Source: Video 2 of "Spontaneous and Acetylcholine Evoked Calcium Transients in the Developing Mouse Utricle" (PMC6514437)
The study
The authors excise the utricle, a balance organ of the inner ear, from mice of different ages and image calcium in its sensory epithelium, which contains hair cells, supporting cells and nerve endings, with or without applied drugs.

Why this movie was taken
It is the postnatal day 3 (P3) recording in the baseline condition, with no stimulus. Gad2-Cre drives the calcium sensor GCaMP5G (G5) and tdTomato in a subset of cells; tdTomato is not shown. Blue is resting G5 fluorescence (each pixel's minimum over the sequence); green is the change in G5 fluorescence relative to rest (ΔF/F), reporting calcium changes. Single panel, one swept-field confocal plane, 60x water objective, 21 °C. The plane cuts the epithelium at a shallow angle: deep, through the bases of supporting cells, at upper left; near the apical surface at lower right. Acquired at 10 frames per second; printed clock runs 0 to 99.8 s. Axes in µm; the full imaging field is 138 × 138 µm.

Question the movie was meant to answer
Does calcium change in the unstimulated P3 utricle, and if so in which cells, where, for how long, and with what relation between cells?

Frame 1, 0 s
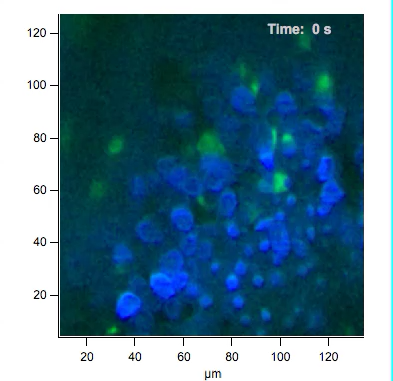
The P3 utricle is a balance epithelium still being assembled: hair cells with apical bundles transduce head movement and signal to afferent endings, while supporting cells span the full depth, with their bases below the hair cells, and maintain ions and structure. Calcium serves these cells differently, driving transmitter release in hair cells and, in supporting cells, often reflecting release from internal stores. In the neonatal cochlea, supporting cells release ATP spontaneously and excite their neighbours; whether anything comparable happens here without a stimulus is what this recording tests.

Calcium is already elevated at scattered sites at time zero, so the tissue is not uniformly quiet. G5 ΔF/F is raised in about fifteen small patches, while most strongly labelled round bodies sit near their own minimum. In this mouse line, at P6, such bright bodies are hair cells of type I shape (PMC8455828), so activity between them probably lies in supporting cells or nerve endings. One active site is a thin process about 8 to 10 µm long beside a resting cell body, with a compact active spot nearby; below them, a moderately labelled body next to the strongest site is itself raised, so a hair cell may be active too. Shape alone cannot settle identity, and one frame cannot show whether these signals are rising, falling or linked.

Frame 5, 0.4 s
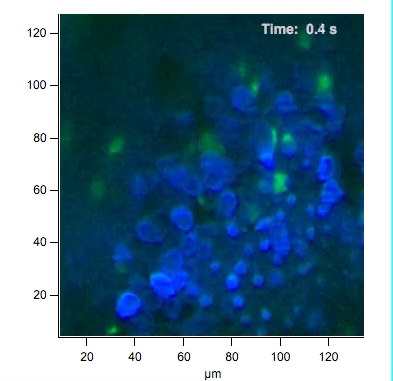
Most active cells hold their calcium elevation over 0.4 s, but a few are already clearing it. The thin process, the compact spot beside it and the strongly active cell below them keep the same outlines and nearly the same ΔF/F, and no new site appears. In contrast, the broad patch beside the large resting cell body loses about 30% of its signal, a small spot on the other side of that cell about a quarter, and the labelled body next to the strongly active cell about 15%. The whole-field ΔF/F dims as well, but these sites fall further than their surroundings, so calcium removal by pumps and store reuptake is the likely cause.

This interval is too short to settle duration or coupling. GCaMP5G's own signal halves in about 154 ms (PMC8455828), so the steady sites probably still contain raised calcium, but a continuing influx and a sustained store release would look alike. Calcium waves among cochlear supporting cells travel roughly 10 µm/s, only about half a cell width in this time, so the lack of visible spread does not yet rule out cell-to-cell signalling.

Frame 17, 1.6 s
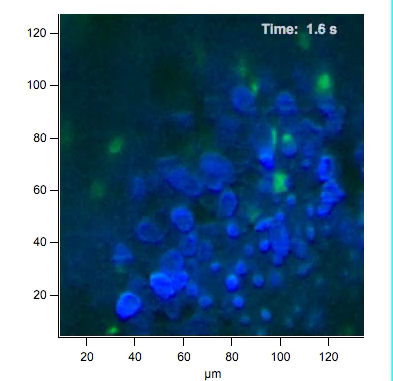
The tissue is now separating into two kinds of signal, one ending and one persisting. Calcium is clearing in the broad patch beside the large resting cell: its ΔF/F halves in about 0.6 s, is a third of its starting value by 1 s and is barely detectable at 1.6 s. A small spot on the other side of that cell fades over the same period. The two could be parts of one cell or separate cells, and the plane cannot say which. The labelled body beside the strongly active cell falls more slowly, to about half. Because GCaMP5G's own signal halves in about 154 ms (PMC8455828), these falls mostly report calcium removal, through pumps and store reuptake, and each site has its own rate.

The thin process, the spot capping its neighbouring cell and the strongly active cell below far outlast the sensor decay, which favours sustained calcium, though slow tissue drift against a minimum baseline could mimic steady signals at cell edges. No neighbour of these sites rises, although a cochlear-like wave would have covered at least 12 µm, so they show no spread so far.

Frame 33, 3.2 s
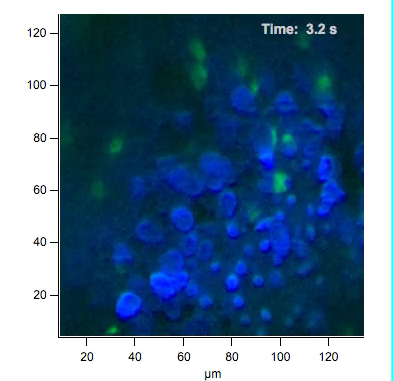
A new calcium signal starts while the tissue is unstimulated, the first onset seen in this recording. Near the supporting-cell bases, a patch that was almost at rest at 1.6 s begins to rise at about 2 s. A second patch, roughly 9 µm away on the side toward the epithelium's interior, follows 0.4 to 0.8 s later and matches or exceeds the first by 3.2 s. This gradual, sequential rise, at roughly 10 to 20 µm/s, fits regenerative calcium release from internal stores, probably through IP3 receptors, better than a brief electrical influx. The patches could be two parts of one supporting cell or two neighbours, coupled by gap junctions or ATP; a single pair could also coincide by chance.

Elsewhere, a bright cell on the opposite side of the active zone starts to dim between 2.8 and 3.2 s, suggesting clearance. The thin process, its neighbouring spot and the strongly active cell persist without recruiting neighbours, so onsets and declines are not synchronised across the tissue.

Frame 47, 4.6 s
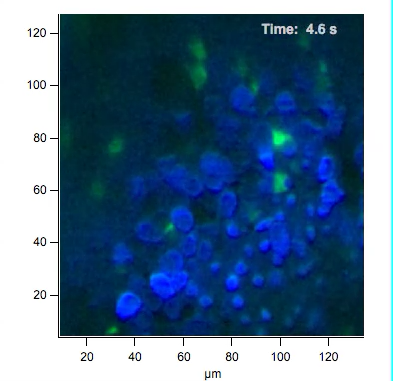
Calcium now rises in the gap between the thin process and the spot capping the neighbouring cell, joining them into one active wedge. The rise starts at about 3.6 s, the gap is bridged by 4.0 s, and its centre is brightest by 4.6 s, while the spot itself stays nearly unchanged. A spread over roughly 5 µm within about 1 s fits store release within one supporting cell moulded around its neighbours, though a newly active cell between two others could look the same. Local spread can therefore start from sites that had been steady for seconds.

A second, small wedge between two resting round bodies appears at about 3.4 to 3.6 s and is clear by 4.0 s. It lies about 55 µm away with no active path between, so the two onsets are probably independent despite their close timing.

The bright cell already declining has lost about half its signal by 4.0 s and continues to clear slowly. A separate compact spot about 5 µm beyond it switches on at 4.0 to 4.4 s and is still brightening at 4.6 s, as if calcium were starting in an adjoining compartment while it falls in the first. The paired basal patches stay elevated.

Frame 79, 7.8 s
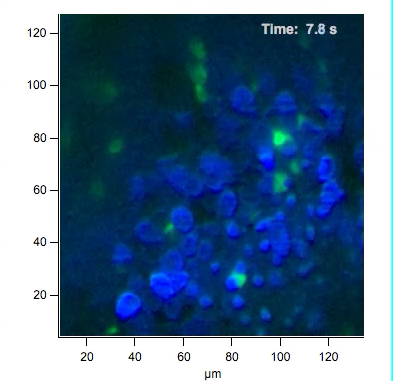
Calcium signalling near the supporting-cell bases now extends to a third patch. It appears next to the earlier pair between 5.6 and 6.2 s, on the side toward the epithelium's interior, and then brightens while the first two stay raised. This consistent direction makes chance less likely. However, the third onset lags the second by about 3 s over roughly 7 µm, far slower than the 10 to 20 µm/s I estimated earlier, so a steady wave no longer fits. Stepwise store release, within one supporting cell or between coupled neighbours, is more plausible.

Nearer the apical surface, a small profile beside a resting round one switches on by 5.2 s, brightens until about 6.2 s and stays high. No visible path links it to active sites over 35 µm away, so it probably fired independently. Smaller signals near the two brightest cells, one building slowly and one starting at 7.2 s, could be recruited neighbours, though the gaps stay dark. Meanwhile two slender active sites closer to the basal side fade, so calcium activity continually shifts between sites.

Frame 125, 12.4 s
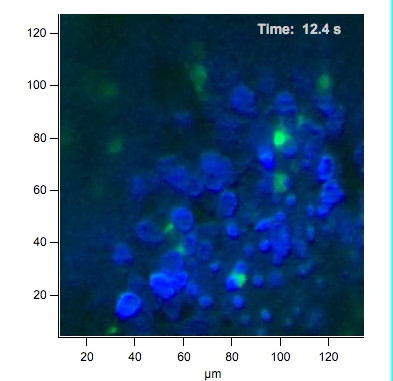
Different sites in the resting P3 epithelium now show very different calcium durations. Among the supporting-cell bases, the signal is clearing: the first patch to rise is almost gone by 12.4 s after roughly 9 s, and the third, though last to rise, is dimming as well, while the middle one persists. Clearance does not simply follow the order of onset, so each patch probably sets its own balance of store release, pumping and reuptake, whether it is a separate cell or a compartment.

Closer to the apical side, a small site beside resting cells rises at about 9 s, peaks near 10 s and is gone by 11.6 s. A brief release or influx could explain this; its cell type is unclear. The small signal between the two brightest cells peaks twice, near 6.5 and 8 s, and falls to about a quarter by 11 s while both bright cells stay high, which weakens the recruitment idea.

A spot about 9 µm from the earlier small wedge lights at 10.4 to 10.8 s, some 7 s later, too late for a fast wave. The site toward the epithelium's edge that was active at time zero and cleared from about 3 s fires again by 12.4 s, rising in about 0.4 s, so the same cell or compartment can signal more than once without a stimulus.

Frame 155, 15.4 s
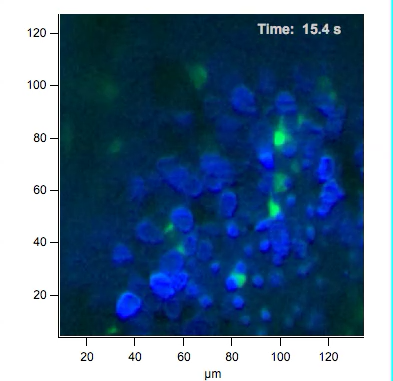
Calcium now spreads within a cell that has been active since the recording began. From about 12.4 s, G5 ΔF/F extends from the brightest cell into a tapering arm toward a resting round body, clear by 13 to 14 s and about 6 to 8 µm long, while the core stays high. A wedge filling the space between rounder cells is the shape expected of a supporting cell, and filling within about 1 s fits store release advancing into its process, though a slender neighbour could look similar.

A separate site switches on between 13.4 and 14.0 s, about 9 µm from the strongly active cell seen since time zero. It rises in about 0.8 s, stays high and gains a thin extension toward that cell. The older cell had been active for over 13 s without recruiting it, so the onset is probably independent.

Other sites signal briefly. The broad patch beside the large resting cell, which was clearing at the start, fires again at about 13.8 s, peaks near 14.2 s and is almost gone by 15.4 s. The edge site that fired at 12.4 s falls, then fires again at 14.4 s. Both repeat at the same place, which points to cells that can recharge and release again.

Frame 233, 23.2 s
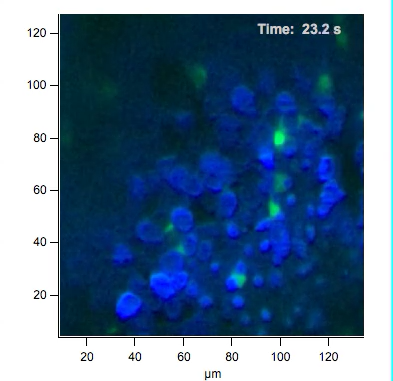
The site toward the edge of the epithelium is now releasing calcium repeatedly; it is the one that was active at time zero and fired at 12.4 and 14.4 s. Its G5 ΔF/F is high near 16.4 and 19.4 s and rising again by 23.2 s, with lows near 18 and 22.4 s, so it cycles every 2 to 4 s. Alternating IP3-driven release and store refilling would fit, but bursts of electrical calcium entry in a hair cell or nerve ending could too. Another patch about 16 to 18 µm away starts between 17 and 18 s and stays raised without following the cycles, which argues against tight coupling.

Other sites signal briefly. The small site between the two brightest cells, which had faded by about 11 s, fires again with a peak near 16.5 s and clears by about 20.6 s, so it too repeats. A wedge between two resting round bodies rises by 20 s, peaks near 21 s and is gone by 23.2 s. One basal patch, raised since time zero, also fades away during this interval.

The brightest cell keeps its core and tapering arm active, while its weaker side extension fades, so calcium is being held locally.

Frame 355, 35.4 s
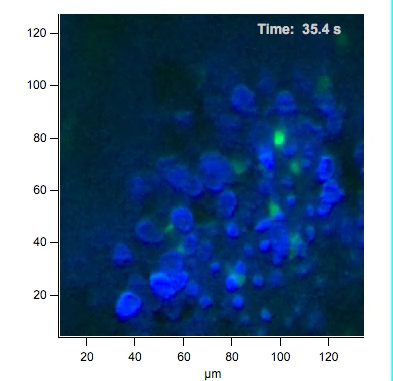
The brightest cell is now clearing calcium from its tapering arm while its core stays high. The arm is still active at 27.2 s, weakens by 29.2 s and is barely visible by 33.4 s, leaving the narrow compartment to recover before the core. Faster extrusion or reuptake in a thin process, with release continuing in the body, would explain this. Below it, the strongly active cell seen since time zero declines steadily, falls faster from about 28 s and clears by 33.4 s, ending a signal of more than 30 s. The site that switched on near 14 s, beyond that cell, is still active.

The small site between these cells, already seen firing at 6 to 8 and 16.5 s, fires again: it rises at about 29 s, peaks near 30.5 to 31 s, falls by 33.4 s and is raised once more at 35.4 s. Because it also fired while its neighbour was steady, its timing gives no good sign of coupling. The edge site cycles on, with further peaks every 2 to 4 s until about 35 s, so individual cells or compartments fire repeatedly without stimulation.

A site on another side of the large resting cell, about 17 µm from the patch that fired there at 14 s, signals from 34 s. A new patch also appears by 33.4 s, while the lasting basal patch clears.

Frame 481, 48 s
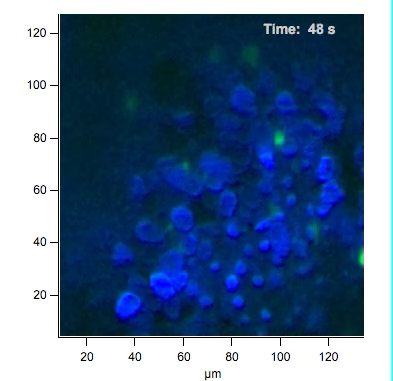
Calcium is clearing at two speeds, while new sites keep starting without a stimulus. On the basal side of a cluster of small resting profiles, a compact site fires at about 35.5 s, peaks near 37 s, weakens by 39.6 s and is gone by 43.8 s. A patch about 6 to 7 µm away has been active since about 5 s and was already in slow decline for many seconds before this site fired; it reaches rest at about 45 s. Their end times are close but their time courses are not, so the two probably belong to independently controlled cells or compartments.

The brightest site instead dims gradually through 48 s, as do the wedge above the elongated cells, which has been active since about 14 s, and the small wedge that lit at 3.6 s. Probably store release is waning there while pumps and reuptake continue, though bleaching or drift could contribute.

Two patches on the basal side start at about 36 to 37 s: one peaks near 38 s and fades by about 46 s, and a deeper one stays raised to 48 s. Toward the apical side, a slender site appears by 46 s and another, weakly active from 43.8 s, jumps to a strong signal by 48 s. They lie about 20 µm apart with no visible bridge, so both probably fired independently.

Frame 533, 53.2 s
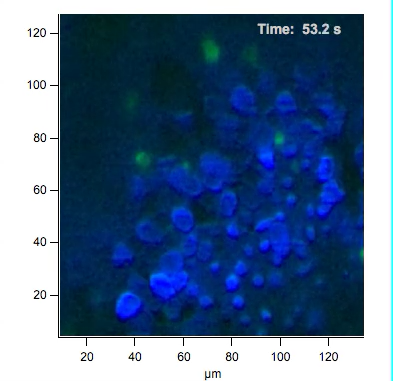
A new calcium rise, probably store release, begins in a patch at the level of the supporting-cell bases. G5 ΔF/F there is barely raised at 48 s, climbs over about 1.5 s to near its peak by 49.6 to 50.6 s, then holds through 53.2 s. This rise and plateau outlast the sensor's own decay, and the depth favours a supporting cell over a hair cell, though a nerve ending remains possible. A patch about 16 µm away was already active and fades as this one rises. The space between them stays dark, so no wave links them visibly.

A second, rounded basal site starts near 51.6 s and is still brightening at 53.2 s. It lies roughly 40 to 50 µm from the first, so its onset is probably independent.

Toward the apical side, the slender site clears by about 50.6 s, while the strong site holds until then and has almost cleared by 53.2 s. The long-active bright site and thin process keep dimming, so activity shifts again between cells.

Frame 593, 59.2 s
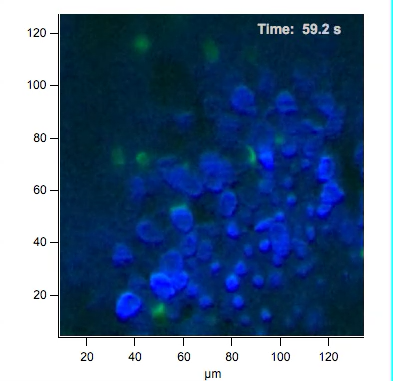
Calcium rises in a labelled cell body as well as between bodies. The body that was raised at time zero, below the brightest cell, lights as a whole at 55.6 s together with a diffuse surround, peaks within about 0.6 s and fades by 59 s. Whole-body transients of a few seconds are what type I hair cells show at P1 in this study, so this is the best candidate so far for a hair-cell event.

Toward the epithelium's interior, a thin crescent about 8 µm long switches on at about 57.5 to 58 s and brightens while the adjacent strongly labelled body stays at rest. It bows toward that body, so it may instead cup a dim cell on its other side. A calyx ending is at least as likely as a supporting-cell process: at P6, large, long-lasting signals that envelop type I-shaped cells were read as calyces (PMC8455828). A cap on a resting round cell, from about 56 s, and a site nearer the edge, by 56.2 s, also persist.

Among the supporting-cell bases, a patch rises from 54 s and stays raised, while the one that rose near 49 s dims from about 57 s. Beside the basal site that started near 51.6 s, another appears at 58.2 s, roughly 8 to 10 µm away. A delay of over 6 s argues against a fast wave; slow coupling or coincidence remains possible.

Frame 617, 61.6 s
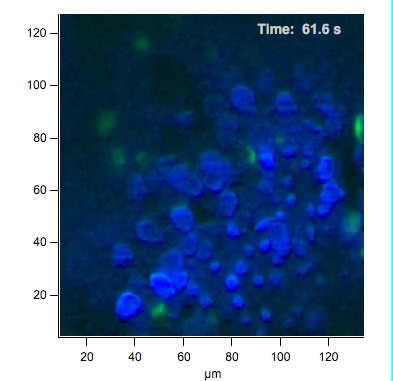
Calcium is starting in a fresh set of cells while several older signals end. At the level of the supporting-cell bases, a patch starts near 60.4 s and keeps brightening. It lies about 14 to 16 µm from the basal site that lit at 58.2 s, itself a late neighbour of the 51.6 s site. This order could reflect slow ATP or gap-junction signalling, but the gaps stay dark, and spread between adjacent vestibular supporting cells was reported as absent or modest in the first postnatal week (PMC8455828), so coincidence is at least as likely.

On the opposite, shallower side, a slender site goes from rest at 60.8 s to strongly active by 61.6 s, and a rounder one rises almost together with it, about 37 µm away. A wave linking them would need roughly 90 µm/s, far above cochlear speeds, so they probably fired independently or share an unseen input.

The cap on the round cell, which peaked near 58 s, has lost about half its signal by 61.2 s, some 5 s after its onset. The rounded basal site and the basal patch already in decline nearly clear, probably through pumping and reuptake. The crescent stays active without the adjacent labelled body responding.

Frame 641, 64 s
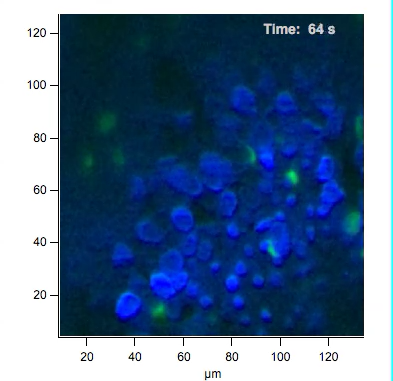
Calcium is rising in a fourth site at the level of the supporting-cell bases, where G5 ΔF/F appears at about 62.6 to 63.2 s, roughly 13 µm beyond the site that lit at 58.2 s. Starts have moved outward from the 51.6 s site, now cleared, at only about 2 µm/s overall. That matches the speed between inner border cells of the cochlea, where spread died out after about three cells, but the same study saw no such spread between adjacent vestibular supporting cells (PMC8455828). With no signal bridging the sites here, and onsets frequent elsewhere, the order remains only suggestive.

Toward the apical side, a narrow wedge between a small round profile and a larger elongated cell switches on by 62.8 s. Its gap-filling shape suits a supporting-cell process. About 29 µm away, a compact site beside a resting round profile switches on between 63.4 and 64 s, probably independently. Its rise takes about 0.8 s, as at other sites toward the apical side, whereas several basal sites took 2 to 3 s, so its speed alone does not point to electrical calcium entry.

The slender site dims from 62.8 s while its near-simultaneous partner stays high, so each clears calcium on its own schedule. A deep basal patch, the one from about 54 s, also nearly clears.

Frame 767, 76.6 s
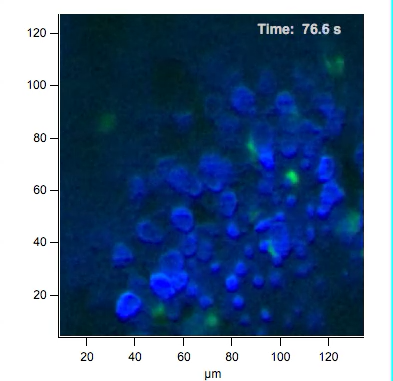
Calcium release restarts in the crescent-shaped process near the epithelium's interior, but in a different part of it. The process dims until about 73 s; by 74.4 s activity has moved 4 to 5 µm along it, leaving a weaker tail beside the resting body at 76.6 s. This may be a second release event within one cell, whether a supporting-cell process or a calyx ending, though an adjoining process remains possible.

Signal durations diverge sharply. The compact site that rose at 64 s stays high for over 12 s, favouring sustained release over a single electrical burst. In contrast, the wedge between two resting round bodies that fired near 21 s fires again, from about 70.2 to 73.6 s, with almost the same size and a similar duration of about 3 s. Two small sites about 39 µm apart are raised at 68.2 s and gone by 72.4 s, while one near the edge peaks at 68.2 s, falls, and rises again by 76.6 s. Such repeats suggest that particular cells or compartments have their own stereotyped signal.

Among the supporting-cell bases, two of the three remaining sites clear by 74.4 s and no fifth lights beyond them, so any slow recruitment stopped or the sequence was coincidental. A new distant patch appears by 76.6 s, so spontaneous onsets continue.

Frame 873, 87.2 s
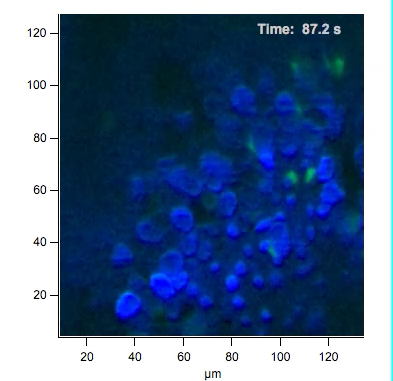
Spontaneous calcium release now appears in a second compartment beside one that has been active for a long time. The compact site that fired at 64 s is still high when a neighbour about 8 µm away switches on at about 82 s, brightens by 83.4 s and then slowly declines. By 87.2 s the older site has dimmed somewhat while the newer one stays strong. The gap stays dark and the delay is about 18 s, so fast wave recruitment is very unlikely. Independent release in two supporting cells, or in two parts of one, fits better, although nerve endings cannot be excluded.

Two other sites, about 30 µm apart, both start at about 78.6 to 78.8 s. One caps a resting round body, and both have nearly cleared by 83.6 s. No path joins them, and a wave would have to cover that distance within a few tenths of a second, so they coincided by chance or shared an unseen input.

The crescent and the wedge beside the elongated cell fade slowly, and a deep basal patch has almost cleared by 87.2 s. Near the far edge, the basal-side patch that fired from 36 to 46 s rises again from about 80 s and holds, another site that repeats at the same place.

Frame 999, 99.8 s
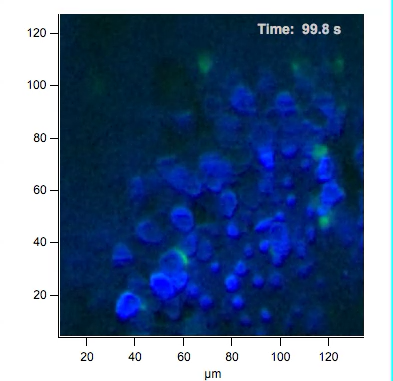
Calcium clears from the paired compartments on separate schedules, which supports independent control of release and removal. The one that started near 82 s is gone by 91.4 s, after about 9 s, while its older neighbour fades gradually until about 97 s, more than 30 s after its onset.

Several earlier sites fire again in the same places. The labelled body that fired at 55.6 s lights at 88.8 s, again with a diffuse surround, and clears by about 93 s, a hair-cell-like event. The broad patch beside the large resting cell fires for about 1 s near 88 s, the edge site near 89 s, and the site on the large cell's other side from 94.6 to 98.4 s.

A thin crescent capping a large resting body switches on at 91.4 to 91.8 s and holds to the end without that body responding. Enveloping, long-lasting signals were read as calyces at P6 (PMC8455828), so a calyx ending is at least as likely as a wrapped supporting-cell process.

Two sites about 27 µm apart light about 3.4 s apart, at 95.8 and 99.2 s. That lag would allow a cochlear-speed wave, but the cells between stay mostly at rest. A basal patch starts by 99.8 s where one was active from 2.6 to 32 s. Over 100 s the unstimulated P3 utricle thus shows local, asynchronous calcium signals lasting about one second to tens of seconds, with no tissue-wide wave.

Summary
In the P3 utricle, hair cells convert head motion into afferent signals, and supporting cells surround them and maintain the epithelium. Without a stimulus, calcium rises here at scattered sites, mostly between labelled bodies that stay at rest, so probably in supporting cells and perhaps calyx endings. About fifteen sites are active at 0 s. By 4.6 s, a thin process and a nearby spot have joined into one wedge. That wedge contracts to a core by 35.4 s, is faint at 61.6 s and is gone by 99.8 s. Other sites last about a second and many repeat: one near the edge, active at the start, fires about ten times from 12 to 36 s, every 2 to 4 s. One labelled body lights as a whole at 0, 55.6 and 89 s, as hair cells do. New onsets continue throughout, including basal sites at 51.6 to 63.2 s, a compact site at 64 s and a crescent at 91.6 s. Long plateaus suggest release from internal stores, then clearance by pumps and reuptake, but no drug here tests this.

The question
Yes: calcium changes spontaneously, shown clearly by comparing 0, 4.6, 35.4, 61.6 and 99.8 s. Signals occur from basal to near-apical levels, mostly beside or between resting bodies, and last from about 1 s to about 60 s. Bleaching or drift may stretch the longest decays. Several near-apical sites rise in about 1 s and decline over tens of seconds, several basal ones take 2 to 3 s to rise, and a third group rises in about 0.4 s and falls within a few seconds. Sites are largely asynchronous, with no tissue-wide wave. Local spread is visible at 3.6 to 4.6 s and 12.4 to 14 s; stepwise recruitment at 2 to 7.8 s and 51.6 to 63.2 s is not established. Cell identity is answered only partly: gap-filling shapes favour supporting cells, wrapping ones could be calyces, and whole-body events suggest hair cells, but no marker confirms this.

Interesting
1. Active sites often wrap or wedge against strongly labelled bodies that stay at rest (crescents at 61.6 and 99.8 s). In this mouse line, at P6, bright bodies are type I-shaped hair cells and large ATP-evoked signals enveloping them were read as calyces (PMC8455828), so the crescents may be calyces rather than supporting cells. I am confident of the pattern but unsure of identity, and ΔF/F favours dimly labelled cells. Post-hoc myosin VIIa, Sox2, tenascin-C and neurofilament staining would test this.

2. The long-active wedge changes its active area, and its arm clears before its core (27 to 33 s). Calcium may be controlled separately within one cell. I am moderately confident; neighbours could overlap. Fast z-stacks with a membrane label, plus IP3-receptor block or store depletion, would test it.

3. Basal sites started progressively farther out from 51.6 to 63.2 s, at about 2 µm/s, with dark gaps. Cochlear border cells spread calcium at that speed, but spread between adjacent vestibular supporting cells was reported as absent or modest (PMC8455828). Here 17 pairs of onsets lie within 16 µm and 8 s of each other, against about 18 expected if onset times are shuffled, and a chain of four basal sites arises in about 6% of shuffles. Coincidence is therefore the simpler reading. Longer recordings, then apyrase, purinergic antagonists or gap-junction blockers, would test it.

